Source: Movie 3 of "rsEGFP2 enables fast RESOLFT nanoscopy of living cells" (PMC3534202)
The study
The authors make a variant of EGFP, called rsEGFP2, that can be switched on and off repeatedly with light. They characterise it and test it as a label for RESOLFT, a super-resolution method that scans the sample point by point with a doughnut-shaped switching-off beam.

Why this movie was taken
It is one of several test recordings on different cell structures. A living PtK2 cell (Potorous tridactylis line) expresses rsEGFP2 fused to the protein Pex16, which labels peroxisomes; the bright objects are the labelled peroxisomes. Single panel; the grey bands above and below are not image. The colours are false colours for one fluorescence signal, apparently black through red to yellow with rising intensity (no colour key is given). The RESOLFT images were computationally restored and the pixels interpolated from 40 to 20 nm. 20 images, one every 0.5 s, about 10 s in all; played at real speed. Field 3 µm × 2 µm; no scale bar or clock.

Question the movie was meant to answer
What can be seen of individual labelled peroxisomes, in position, shape and signal, when a small field is imaged twice per second?

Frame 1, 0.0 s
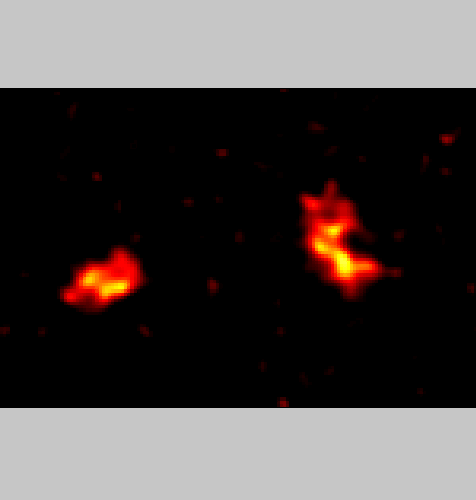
Peroxisomes are single-membrane organelles that oxidise very-long-chain and branched fatty acids and break down the hydrogen peroxide this makes. Pex16 is a protein of their membrane; in mammalian cells it helps recruit Pex3 and, through it, other membrane proteins (PMC3759792), so the rsEGFP2 signal should report the organelle's envelope rather than its enzyme-filled matrix. In other mammalian cells most peroxisomes only jiggle in the crowded cytoplasm or on loose tethers, while a minority, about 5% in one study (PMC5888202), run along microtubules on kinesin or dynein. Imaging every half second should tell these behaviours apart and show whether the organelles bend, elongate or divide.

At the start, two separate Pex16-bearing structures lie with their centres about 1.5 µm apart. One is compact, about 0.55 µm long; the other is a bent body about 0.7 µm long with a side projection. Peroxisomes in fixed human fibroblasts measured 0.13–0.65 µm across (PMC5016101), so the compact one could be a single organelle, while the bent one is at or beyond the top of that range and could be one irregular peroxisome or two or more touching. Pex16 signal is uneven in each, with several brighter patches, which may be membrane domains, folds or overlap, though few photons and image restoration can also create such patches. The faint specks between them are probably noise, so they are weak evidence for small Pex16 vesicles. One frame cannot yet show movement.

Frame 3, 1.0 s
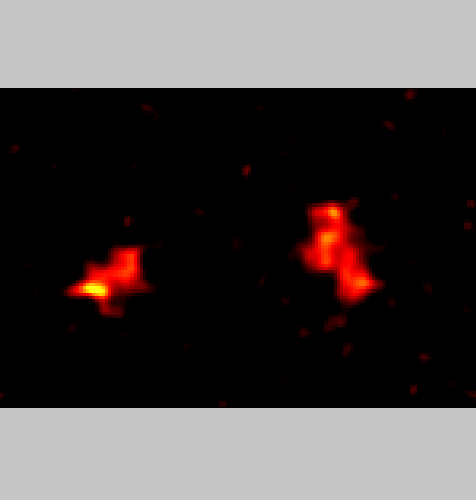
Both peroxisomes stay nearly where they were, as expected if they are tethered or caged by the cytoplasm. Over one second their centres shift by less than about 0.1 µm with no shared direction, whereas motor-driven peroxisomes in other mammalian cells can cover several tenths of a micrometre in that time.

The bent body now looks more like two lobes meeting at a narrower waist, and its Pex16 signal is already split into two main patches at 0.5 s. That would fit two touching peroxisomes, or one peroxisome bending or rotating, but Pex16 signal still bridges the lobes, so this is not division. Its peak signal falls, while the compact peroxisome brightens and then dims; small focus changes, photon noise or some bleaching could explain this without Pex16 leaving the membrane.

The side projection noted earlier does not persist, so it is poor evidence for a membrane tubule. The specks also change from frame to frame, which supports noise over vesicles.

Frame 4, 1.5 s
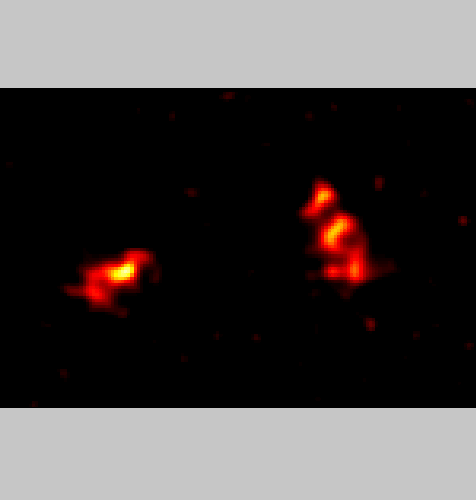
The larger Pex16-bearing body is jostled and probably bent or rotated. Its bright patches all shift about 0.1 µm in broadly the same direction, while the compact peroxisome's outline stays almost in place, so stage drift is unlikely. Thermal and cytoskeletal jostling on a loose tether would suffice; a short motor-driven tug is possible, but one step cannot show a directed run.

Its signal now falls into three segments, so my two-lobe reading was too simple. The end segment is almost cut off, with only faint Pex16 signal bridging the gap. That could be a cluster of small peroxisomes, or one constricted or folded organelle, though movement during the point-by-point scan can also break up a shape. Fission would require the gap to persist and the pieces to part.

In the compact peroxisome the brightest patch shifts about 0.2 µm along the body. Pex16 could diffuse that far in the membrane, but tilting or photon noise could look the same. The larger body's brightest patch gets brighter, yet its summed signal falls, and both structures now give only about 70% of their starting signal. A parallel loss in two separate organelles fits bleaching or switching fatigue of rsEGFP2 better than Pex16 leaving either membrane.

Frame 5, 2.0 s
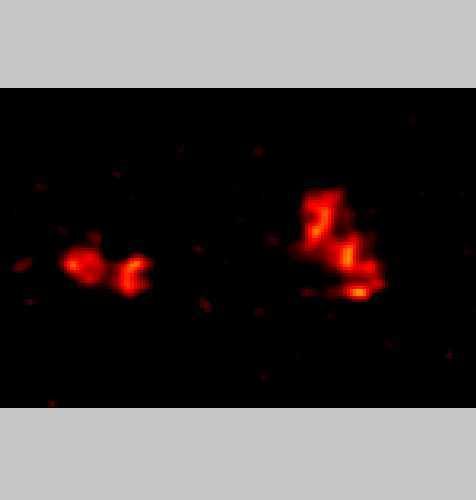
The compact peroxisome now looks like two bodies side by side, so my reading of it as one compact organelle is in doubt. Its Pex16 signal falls into two lobes about 0.3 µm apart, joined by a faint bridge near the previous brightest patch, while total length barely changes and its long axis swings by roughly 40°. Two touching peroxisomes turning into view, or one constricted organelle tilting, would fit. Fission is less likely: half a second is short for constriction, and the lobes have not parted. One lobe is dimmer in its middle, as expected for a membrane protein around an unlabelled matrix, but one noisy frame is weak evidence.

The larger body moves back towards where it was at 1.0 s, its main patches shifting roughly 0.15 µm if I match them correctly. A step out followed by a step back is what jostling on a loose tether gives, and it weakens the idea of a motor tug at 1.5 s. The compact pair does not follow. The gap that nearly cut off the larger body's end segment has closed, which argues against fission there and favours flexing, rotation or scan-time motion.

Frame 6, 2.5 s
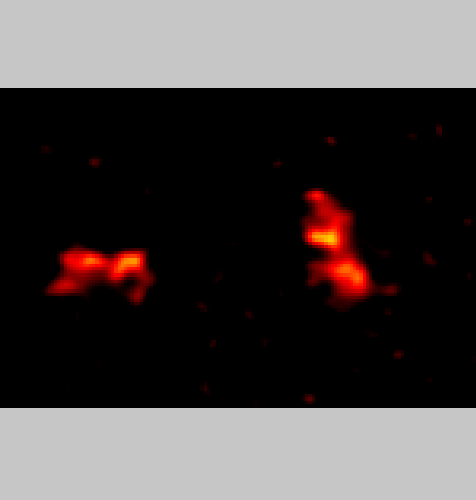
The compact peroxisome keeps its two-lobed form for a second frame, which strengthens the case for two touching peroxisomes or one with a real waist. Its lobes remain about 0.3 µm apart and the Pex16 signal bridging them is stronger, so they are not separating. Faint extensions now reach from both lobes, but the larger body's early projection vanished, so one frame cannot make these tubules.

The larger body refolds or turns in place. Its overall length stays between 0.7 and 0.8 µm, while the brightest patch near one end shifts about 0.15 µm inward and the end segment merges into its neighbour, leaving two main lobes. Local jostling of a loosely held, flexible organelle or cluster would fit; a motor run would carry the whole body along. My three-segment count at 1.5 s now looks unreliable as a count of peroxisomes.

The dim centre seen in one compact lobe is gone, weakening it as evidence of a membrane rim. The larger body's brightest patch is again brighter, but the two structures together still give only about three-quarters of their starting signal. Peak brightness follows how Pex16 signal happens to be gathered, so it cannot rule out gradual bleaching.

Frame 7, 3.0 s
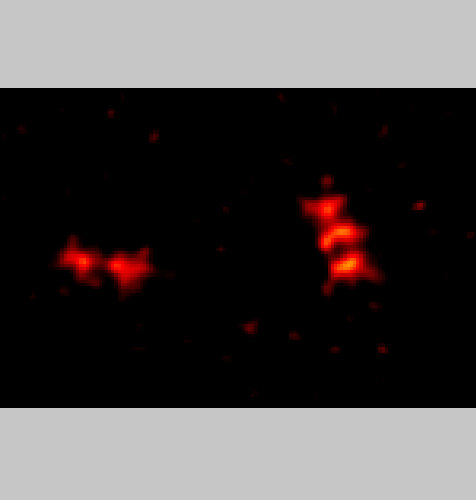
The larger Pex16-bearing body keeps flexing or turning in place. Three segments about 0.15–0.2 µm apart have reappeared, so I may have dismissed the three-segment reading too quickly. A cluster of small, touching peroxisomes is plausible, but so is one folded organelle. The middle segment arches over a dim gap, with weaker Pex16 signal joining it to the segment below. Those two could be opposite sides of one envelope around unlabelled matrix, though scan-time motion or noise could also make the gap.

The compact pair holds its two lobes for a third frame, still about 0.3 µm apart. The bridge is fainter again, but with no widening between lobes this favours two neighbours held together, or a stable waist, over active fission.

The extensions seen at 2.5 s have shrunk or changed direction, so they are poor evidence for stable tubules. Summed signal drops by about a third in half a second and now stands near half its starting value in both structures. The sudden part could be a focus change, but the steady loss since 0.0 s is most simply bleaching or switching fatigue of rsEGFP2. Neither structure makes a directed run.

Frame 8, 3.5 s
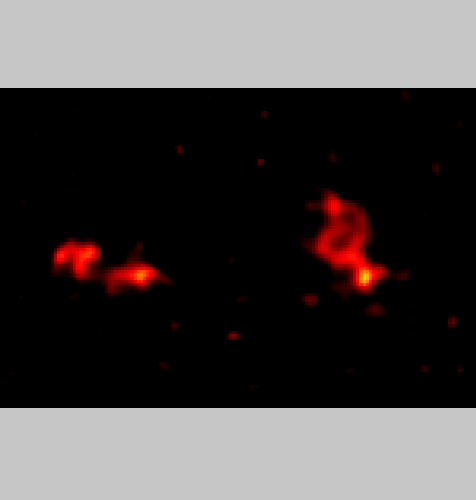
The larger structure briefly takes a ring-like outline, as one peroxisome would if its Pex16-bearing envelope were seen in section. Its upper part forms a closed loop about 0.3 by 0.45 µm, somewhat brighter around the edge than inside, as expected for a membrane protein around unlabelled matrix. The contrast is weak, though: the inside is only about a quarter dimmer than the faintest part of the rim, and small closed dips of similar depth appeared at 0.0 and 3.0 s. A faint bar also crosses the interior, so two touching peroxisomes, a looped tubule or chance remain possible.

My 3.0 s pairing of the middle and lowest segments as two sides of one envelope now looks wrong: the loop lies above the lowest segment. That segment shifts roughly 0.13 µm outward, but Pex16 signal still joins it to the loop. It could be a small neighbour or a bud; nothing has separated.

In the compact pair, one lobe becomes an arch, perhaps part of a rim, and the other is more elongated. Their centres lie slightly farther apart, about 0.37 µm, with a faint bridge remaining, so jostling suffices. The pair brightens somewhat, but the larger structure's summed signal does not recover and the two together stay near 55% of the start, so bleaching remains the likely cause of the loss.

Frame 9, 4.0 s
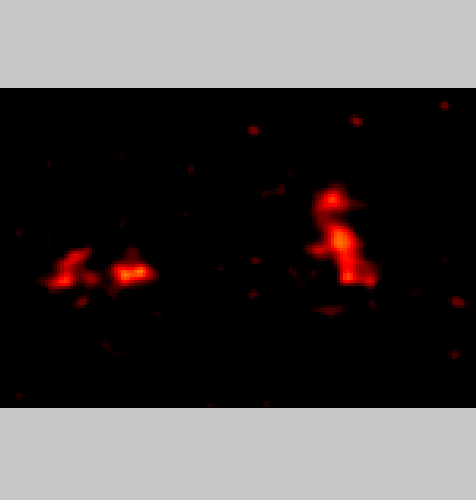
The larger Pex16-bearing structure loses its closed loop within half a second. The brightest middle patch now sits about where the loop's dim interior was, and a faint neck joins it to the end segment. A peroxisome turning or folding, or its neighbours sliding over one another, could do this, but so could noise or scan-time motion. My 3.5 s reading of one envelope seen in section is therefore weakened. The lowest segment has not budded off: it remains joined to the middle and now looks split into two small patches.

In the compact pair, one lobe turns from an arch into a slanted body and shifts roughly 0.1 µm, mostly sideways, past a partner that barely moves. Their separation therefore hardly grows, to about 0.4 µm, while the Pex16 bridge is reduced to a dim patch with an almost dark gap beside it. This favours two loosely associated peroxisomes moving independently. Late fission would also fit, but only if the gap persists and the lobes part. Both structures remain near half their starting signal, which makes a thin membrane bridge harder to detect.

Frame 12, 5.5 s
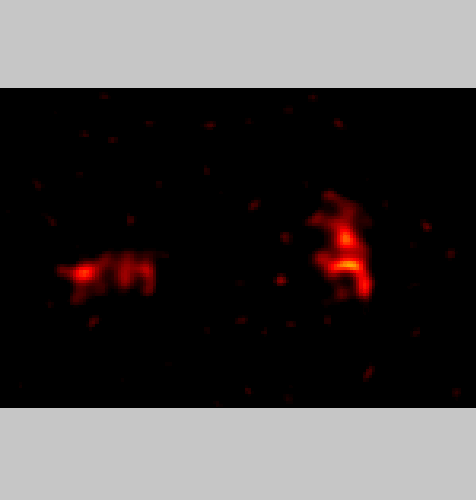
The compact pair stays associated, and its gap does not mature into fission. A dark gap separates the two Pex16-bearing bodies at 4.5 s, but signal joins them again at 5.0 and 5.5 s, with centres still roughly 0.3 µm apart. This fits two peroxisomes jostling while held close together, though one constricted organelle whose thin bridge sometimes goes undetected remains possible. The wider spacing at 3.5–4.0 s was therefore a brief excursion, not the start of parting. At 5.0 s the lobes are joined on two sides around a small dark centre, so a single envelope or two touching, tilted bodies would both fit. At 5.5 s the dimmer partner shows two parallel strips joined at one end, perhaps opposite sides of its envelope.

The larger structure flexes or rotates in place, keeping a length near 0.7 µm. Its neck fills in by 4.5 s, again arguing against a piece being cut off. By 5.5 s its lower part arches around a dim interior, possibly another glimpse of membrane around matrix, while its upper end dims and looks forked. Summed signal keeps falling, to about 45% of the start in the larger structure and 35% in the pair; this fits gradual bleaching or switching fatigue, with tilt, focus and photon noise adding fluctuations.

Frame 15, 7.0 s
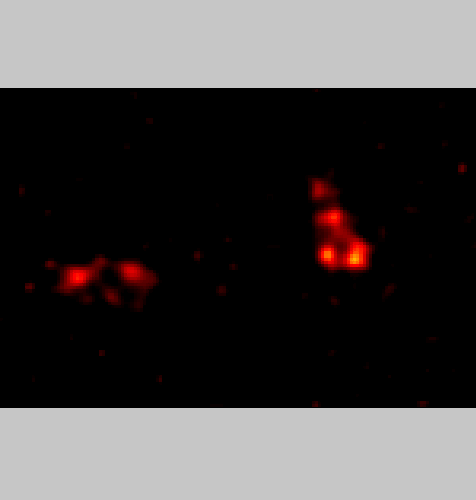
The larger Pex16-bearing structure keeps reshaping around nearly the same place. Its centre steps about 0.1 µm towards its upper end between 5.5 and 6.0 s and then stays there, with the lower end drawing in further by 7.0 s. The pair does not follow, so this is local. The step is similar in size to earlier ones that reversed, so jostling or flexing suffices. Its speed, about 0.2 µm/s, is close to the 0.24 µm/s cut-off used elsewhere for microtubule-driven peroxisomes (PMC5888202), so it is the lack of continued travel, not the speed, that argues against a motor run.

It goes from three beads about 0.2 µm apart at 6.0 s, to a tapering, nearly continuous body at 6.5 s, to four patches now. A chain of small peroxisomes or one folded, constricted organelle would fit either way. A dim pocket lies in its lower part at 6.5 and 7.0 s, open at the first time, so it is only weak support for envelope around unlabelled matrix. A bright dot beside it at 6.5 s is gone now, so it is no evidence of budding.

The pair merges into one body at 6.0 s, then returns to two lobes 0.3–0.35 µm apart. Faint Pex16 signal again borders a dark centre, so a single envelope cannot be excluded; still, no fission. The pair now gives only about a quarter of its starting signal, so its fine outlines rest on few photons.

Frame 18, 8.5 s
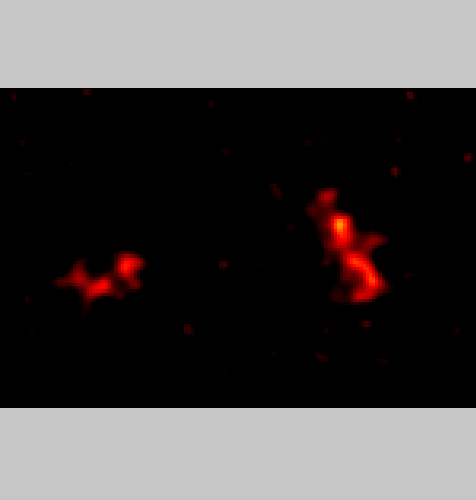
The larger Pex16-bearing structure moves back: its centre returns by roughly 0.1 µm over 1.5 s, with the lower end reaching outward about 0.2 µm and the upper end following less. This to-and-fro fits jostling on a loose tether, with flexing of the outline, and weakens any motor-run reading. Its length varies between about 0.6 and 0.75 µm as it flexes or turns, but Pex16 signal keeps its parts joined. The paired lower patches at 7.0 s give way to a hook around a dim pocket at 8.0 and 8.5 s, again possibly envelope around matrix, though open on one side. The side projection at 8.5 s is not yet evidence of a tubule.

The pair separates across a dark gap at 7.5 s, reconnects as a dim zigzag at 8.0 s, and by 8.5 s shows three patches, the brighter two about 0.2 µm apart. The dark centre bordered at 7.0 s did not last, so the single-envelope reading loses support. At 8.0 s the larger structure shows a bright peak, yet its summed signal is not raised and the pair's is unchanged, so Pex16 signal has only been gathered into fewer spots. The pair stays at a quarter to a third of its starting signal, too dim for a gap to prove that its membranes have parted.

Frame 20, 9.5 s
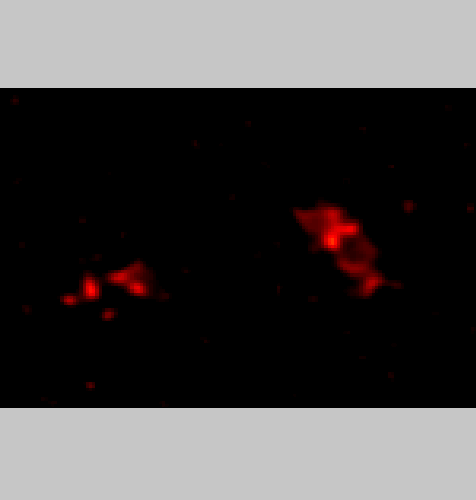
The larger Pex16-bearing structure gives its clearest hints yet of an envelope around unlabelled matrix as it keeps flexing or turning in place. Its lower part forms a nearly closed oval at 9.0 s; a fainter ring, roughly 0.25 µm across, lies about 0.2 µm nearer the upper end at 9.5 s, with an end segment below it. The same peroxisome may have tilted or shifted, or a neighbour has come into section. The ring is very faint and lasts one frame, so noise remains possible. The projection at 8.5 s vanishes, so it was probably no stable tubule.

The pair is joined by a thin Pex16 bridge at 9.0 s and separated by a dark gap at 9.5 s, but its centres stay about 0.3 µm apart. That is no evidence of fission, and the nearby dots last one frame, too briefly to call vesicles.

The larger structure has already lost over a third of its signal between 8.5 and 9.0 s, and by 9.5 s it gives about 30% of its starting signal and the pair about 20%. Because both fade over the whole recording, bleaching or switching fatigue of rsEGFP2 is the likely cause. Both structures remain confined: the larger one's centre ends within 0.05 µm of its start and typically wanders no farther in five seconds than in half a second, as expected for tethering or crowding rather than a sustained motor-like run.

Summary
Peroxisomes are single-membrane organelles that oxidise fatty acids and break down hydrogen peroxide. Pex16 sits in their membrane, so rsEGFP2-Pex16 should outline the envelope around an unlabelled matrix. In other mammalian cells most peroxisomes jiggle locally and a minority run on microtubules.

Here, two Pex16-bearing structures about 1.5 µm apart stay confined for 9.5 s. The smaller, compact at 0.0 s, shows two lobes from 2.0 s. These usually lie 0.25–0.35 µm apart, reaching nearly 0.4 µm at 3.5–4.0 s. Dark gaps at 4.0–4.5 and 7.5 s close again, and another is present at 9.5 s, so fission is not established. The larger structure flexes, turns or rearranges, with a closed loop at 3.5 s and a fainter ring at 9.5 s. Its centre makes steps of up to about 0.1 µm that later reverse, and it typically wanders no farther in 5 s than in 0.5 s, consistent with tethering or crowding. Signal fades throughout: by 9.5 s the two together give about a quarter of their starting signal. The half-time is 4–6 s. Bleaching or switching fatigue of rsEGFP2 is the likely cause.

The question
The movie answers this partly. Position is the clearest result: both structures remain near their starting places from 0.0 to 9.5 s, without a sustained motor-like run. Shape is less certain. The two lobes of the smaller structure recur often enough to be trusted, but most finer outlines, including the loop and ring, last one frame. The larger structure's shape differs nearly as much between neighbouring frames as between frames several seconds apart, so its changes are either faster than 0.5 s or largely photon noise, and do not build up as growth or division would. Peroxisome number, fission and tubules cannot be settled. Signal falls in both structures, and gaps become less trustworthy as photons are lost. The fading cannot be read as Pex16 leaving the membrane. Two structures also cannot represent the cell's whole peroxisome population.

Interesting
1. The smaller structure's lobes keep nearly the same spacing while the signal between them comes and goes. They could be two peroxisomes held together by contacts or one organelle with a thin neck. I favour two neighbours, with low to moderate confidence. A matrix marker bleached in one lobe would show whether contents are shared; electron microscopy of the same structure would show the membranes.

2. The larger structure's loop at 3.5 s and ring at 9.5 s could be an envelope around matrix, touching peroxisomes, a looped tubule or noise. Confidence is low because neither persists and both have weak contrast. Two-colour super-resolution of Pex16 and a matrix enzyme, with z-sections, would test this.

3. The larger structure's displacement reaches its limit within the first half second, as if it were caged within about 0.1 µm. Tethering to the ER, cytoskeletal crowding or measurement noise could set that limit. In human fibroblasts, depleting the ER tether ACBD5 increased peroxisome movement (PMC5294785). I am fairly confident of the confinement, but not of its cause. A fixed cell imaged the same way would give the noise floor; removing ACBD5 or depolymerising microtubules would then separate the causes.

4. The fading is not made good during the recording. That would fit closed membranes that exchange little Pex16 with the rest of the cell over seconds, but a steady bleaching rate alone also explains it. Confidence is low. Bleaching one structure once and watching for recovery at low light would test it.

